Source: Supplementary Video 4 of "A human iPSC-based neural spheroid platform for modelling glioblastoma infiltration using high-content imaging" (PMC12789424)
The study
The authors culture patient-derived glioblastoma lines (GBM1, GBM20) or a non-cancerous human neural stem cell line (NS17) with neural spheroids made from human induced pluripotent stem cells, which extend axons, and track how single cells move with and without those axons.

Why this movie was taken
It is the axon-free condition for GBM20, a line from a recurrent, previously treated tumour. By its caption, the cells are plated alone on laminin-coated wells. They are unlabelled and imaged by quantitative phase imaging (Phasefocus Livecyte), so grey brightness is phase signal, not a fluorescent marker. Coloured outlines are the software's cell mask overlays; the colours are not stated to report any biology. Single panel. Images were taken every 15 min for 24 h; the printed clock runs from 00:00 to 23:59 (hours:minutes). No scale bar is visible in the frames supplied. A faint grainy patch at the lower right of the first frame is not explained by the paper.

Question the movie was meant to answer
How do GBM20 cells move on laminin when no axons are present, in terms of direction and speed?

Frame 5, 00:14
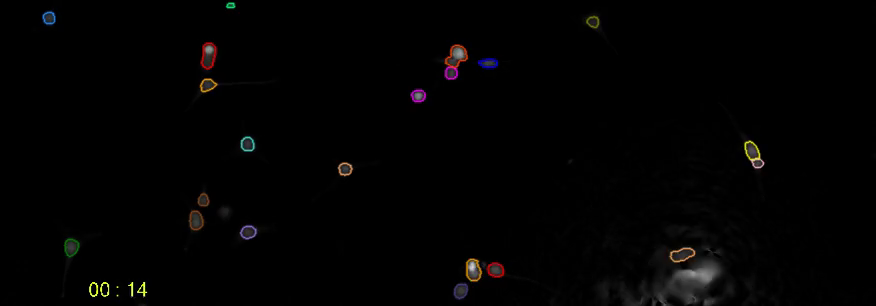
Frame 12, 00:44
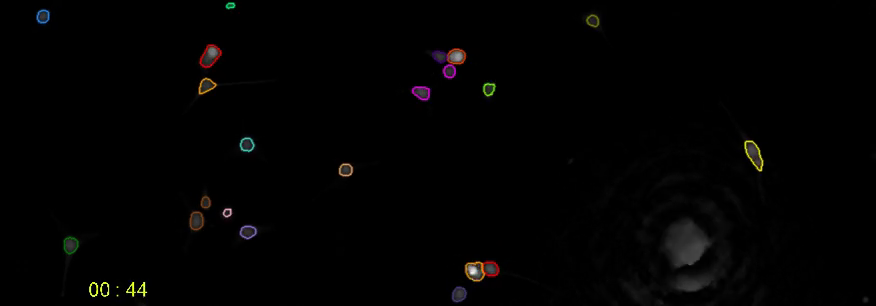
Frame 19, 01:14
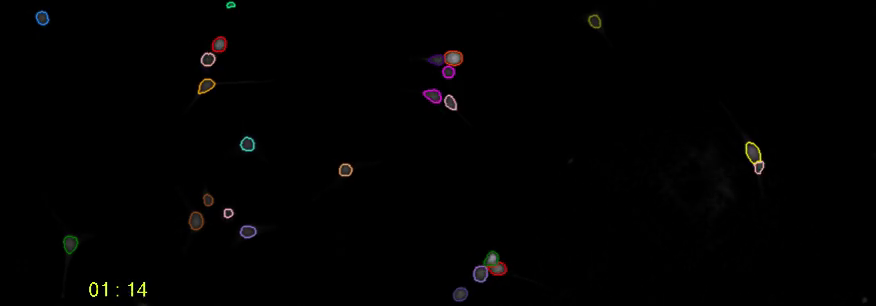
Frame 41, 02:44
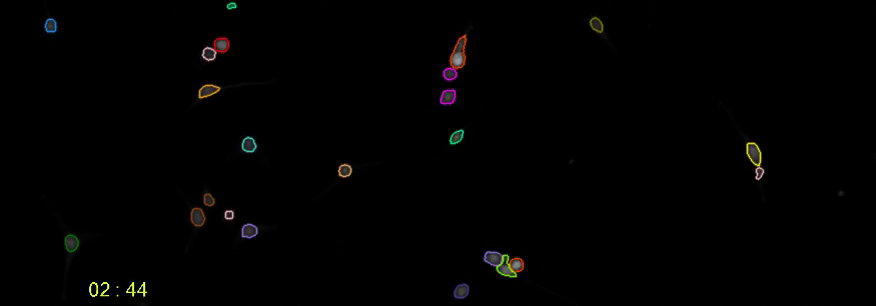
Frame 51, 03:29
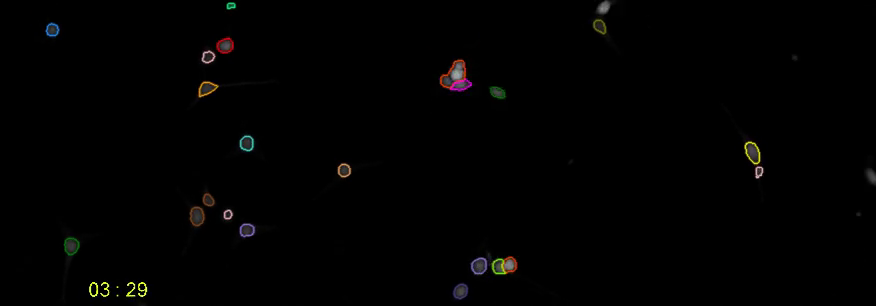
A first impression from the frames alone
Excursions from one cluster return to it more often than expected for an unguided walk. Cells leave and come back at least four times: out and back by 01:14, out by 01:44 and back by 04:59, off the top and back around 12:59-14:44, and out after 17:59 and probably back by 19:59. Departures point different ways, yet the return target is the same. The notes allow attraction or chance. On a uniform coat, repeated returns from several soma-lengths hint at a home-range rule: short-range chemoattraction, following the cell's own deposited trail, or a retained tether. The isolated upper-left cell also stays confined within about three soma-lengths, so confinement may be intrinsic. Identities in the packed group are uncertain.

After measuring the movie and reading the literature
Tumour cell returns look like chance wandering
Two of three trips away from one small group of glioblastoma cells ended back at the group, which is about what undirected walking with the same steps gives, although one fast reversal from far away is not well explained by it.

Most GBM20 cells in this axon-free movie are anchored. A few step about 17 px (roughly 22 µm) per 15 min, and some of these live beside a packed group in the upper middle. The first reader saw at least four departures and returns and suggested a homing rule.

Followed image by image, the list shrinks to three trips by two cells, with two returns. The first two 'excursions' are one five-hour loop: at 01:14 the cell brushed another detached cell, then wandered about 100 µm from the group before joining it near 05:00. Its origin in the group precedes the movie. The 12:59-14:44 event never leaves the group by more than about a soma. The 18:00 departure is real: about 137 µm out, back in contact at 20:00, with identity at the last long step resting on exclusion. That cell then left again and had not rejoined at the end.

Is two of three more than chance? Walkers with the measured steps and turns, started from the real positions beside the real group outline, give two or more returns in 50-58% of cases. A simpler disc model gave 24%. Heading is the more direct test: over 34 off-group steps the mean cosine towards the group was -0.06 +/- 0.13, the same as unbiased walks. Moderate inward bias would produce a value this low in about 1% of trials or fewer; weak bias would escape. Heading to the nearest neighbour was also null in the axon-free GBM1 and NS17 movies, where the test does detect an injected bias. Returns could not be scored there.

Some measurements go against the ordinary reading. Both returns came from far away: among simulated walks that get so far, both cells come back by the end in about 5%, and as quickly as seen in about 0.1%. The rarity is mostly the 18:00 cell, which reversed and came back within 1-2 px of its outward line at two positions. A neighbour's thin process had lain along that line, but it had withdrawn before the turn. These conditions were picked after seeing the tracks, and neither the cell's second trip nor the first cell's loop retraces. It is one event and a lead for a larger data set; trail, tether and attraction remain untested.

The paper plots compass direction and speed; I found no returns in the text or in the figures of this assay. Re-clustering of glioblastoma cells and footprint-guided revisiting are already published. The returns exist; the claimed excess over an unguided walk is not shown.

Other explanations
1. Attraction to the group (about 12%). Moderate inward bias (0.45, 0.6) predicts mean cosine 0.21, 0.31; values as low as observed have p=0.014, 0.001. Bias 0.3 gives p=0.07 and 0.15 gives p=0.22, so weak attraction is not excluded. It would help explain the far returns.

2. Trail, tether or neighbour's process guiding E's first return (about 18% for that one event). For: two intermediate inward positions lie 2.4 and 1.1 px from the outward path; 3% of comparable random returns do as well; a thin process ran along that line at 18:30-18:45; the reversal is rare under the null. Against: two positions in one cell; the last inward point is 12.7 px off; the process no longer reached E at 19:00 and was gone at 19:15, before E turned; E's later positions lie 24-57 px from its own path; A's loop does not retrace (11 px, null median 11-16).

3. Contact adhesion. The group stays packed and B joins it. Explains staying, not returning; compatible with the main reading.

4. Intrinsic confinement. The small upper-left cell stays within 34 px, but it steps only 2.8 px per image, so it says nothing about cells stepping 17 px.

5. Identity error at E's 51 px step (about 5%). If so only A returned.

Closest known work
Nearest opened: PMC7783155 (passages). U87 glioblastoma cells leaving small spheroids on Geltrex first move randomly, then some move radially and re-cluster; modelled with a self-made attractant and short-range mechanical interaction. Same: glioblastoma cells leaving and rejoining a group on flat matrix. Different: established line, spheroids, many tracked nuclei. What is left as new here: nothing established; three trips in another line without inward heading.

PMC8257581 (opened, passages): MDCK cells lay fibronectin/laminin footprints and revisit them. Same idea as E's retraced return; different cells, patterned substrate.

PMC4607978 (opened, passages): PC3 aggregation in 3D faster than random, with an attractant. Different cell and dimension.

PMC6324209 (abstract from search; opened passages gave references only): persistent random walk describes 2D migration, the null used here.

PMC3519902 (search listing only): neural stem line encircling glioma cells.

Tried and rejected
Summed phase signal as identity check: varies 10% or more between images, too noisy for one cell. Automatic return counts: failed the positive control, not used. Neighbour-heading test: real values -0.06 +/- 0.10 (this movie), 0.02 and -0.03 +/- 0.06 (GBM1, NS17); injected bias 0.3 shifts them to 0.09, 0.18, 0.13 and 0.6 to 0.26, 0.36, 0.30, so it detects 0.3 in the other movies but only 0.6 here. Disc model replaced by the real group outline. Drift and duplicates checked.

